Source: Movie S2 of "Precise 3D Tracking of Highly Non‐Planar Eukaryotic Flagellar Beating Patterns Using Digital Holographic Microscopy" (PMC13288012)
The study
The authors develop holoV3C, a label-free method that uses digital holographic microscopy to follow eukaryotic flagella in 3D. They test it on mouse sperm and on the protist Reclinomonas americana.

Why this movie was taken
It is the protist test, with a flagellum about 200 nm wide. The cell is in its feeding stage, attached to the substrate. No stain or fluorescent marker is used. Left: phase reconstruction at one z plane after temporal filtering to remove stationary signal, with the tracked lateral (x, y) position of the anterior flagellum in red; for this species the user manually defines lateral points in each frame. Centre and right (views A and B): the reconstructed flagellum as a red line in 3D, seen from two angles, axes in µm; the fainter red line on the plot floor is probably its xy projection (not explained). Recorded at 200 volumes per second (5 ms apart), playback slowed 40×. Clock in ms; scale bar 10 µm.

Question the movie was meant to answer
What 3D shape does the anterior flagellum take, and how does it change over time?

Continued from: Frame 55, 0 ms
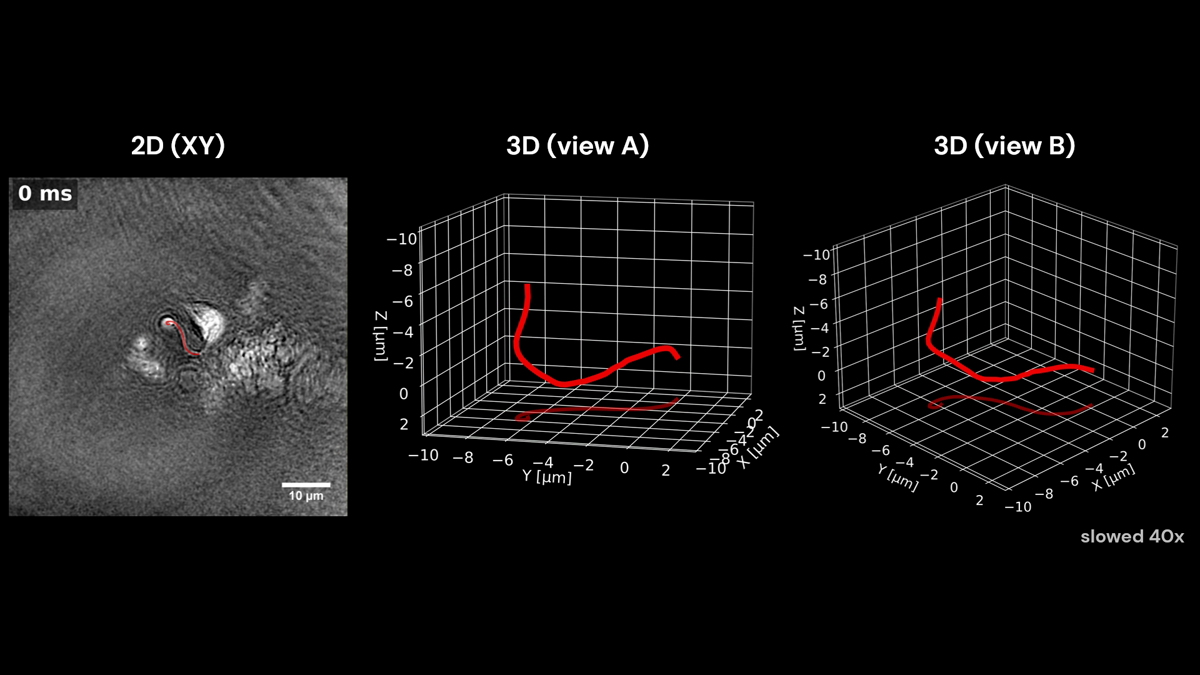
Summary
*Reclinomonas americana* drives its anterior flagellum with three-dimensional bends that pass from base to tip. In other motile eukaryotic flagella, dyneins slide microtubule doublets and structural constraints turn sliding into bending; the same is presumed here. With the cell anchored, the beat should mainly move water, although no flow was measured.

From 0 to 10 ms an old bend unrolls at the tip while an opposite one builds near the base. That bend moves outward as a sharp V at 15 ms, becomes a steep run of about 8 µm through depth at 20 ms, and nears the tip at 25 ms. By 30 ms the opening shape has returned to within about 0.5 µm, and 35 ms repeats 5 ms equally well; at 40 ms, before the movie loops, the shape falls between those at 10 and 15 ms. The period is therefore about 28–29 ms, or roughly 35 Hz. Bends start at about 300 µm/s near the base and average 500–650 µm/s, implying a wavelength of about 14–19 µm. The traced length is about 17 µm, so the flagellum carries about one wave.

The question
The anterior flagellum forms a travelling wave that gyrates in 3D. It passes through a shallow S with a distal end turned steeply through depth (0 and 30 ms), an opening tip with a new basal crest (5 and 35 ms), a basal hook (10 ms), a V (15 and, less exactly, 40 ms), a steep climb (20 ms) and a shallow S with a deep trough (25 ms). For much of the cycle the curve lies close to one plane, tilted about 60–75° from xy. It leaves that plane at the V and most strongly at 20 ms, and each level circles its mean path once per beat in one sense.

The movie answers the question clearly for overall 3D shape and base-to-tip order, but only partly for dynamics. It covers 1.4 beats of one cell at about six samples per beat. Manual xy points, steep segments and probable undertracing at 25 ms limit length, speed and twist. The plot is drawn relative to the traced start, so it cannot show whether the base moves; the phase image suggests that this start lies slightly outside the true insertion. Handedness relative to the cell remains unresolved.

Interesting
The flagellum is nearly planar for part of the beat and twisted in the rest, with the V straying from one plane in both beats (15 and 40 ms). Dynein activity may rotate around the axoneme, or the axoneme may twist; sequential activation of the doublets should give a helical bend, yet most flagella hold a bending plane (PMC8048621). Confidence is moderate; measure signed torsion over many beats and cells with automated tracing.

The tip lies to the same depth side of the traced base at every time point. This may be an asymmetric beat that steers flow or prey, or an effect of cell orientation or nearby surfaces. Confidence is moderate for the offset and low for function; track beads in 3D around cells held at different orientations.

Moving signal in the large bright structure beside the flagellum looks similar at 5 and 30 ms and at 10 and 40 ms, but its edge looks most alike at other spacings, including 15 and 35 ms. The posterior flagellum or cell body may share the rhythm or keep a different one, and diffraction from the anterior flagellum could contribute. Confidence is low; track both flagella simultaneously and test phase locking.

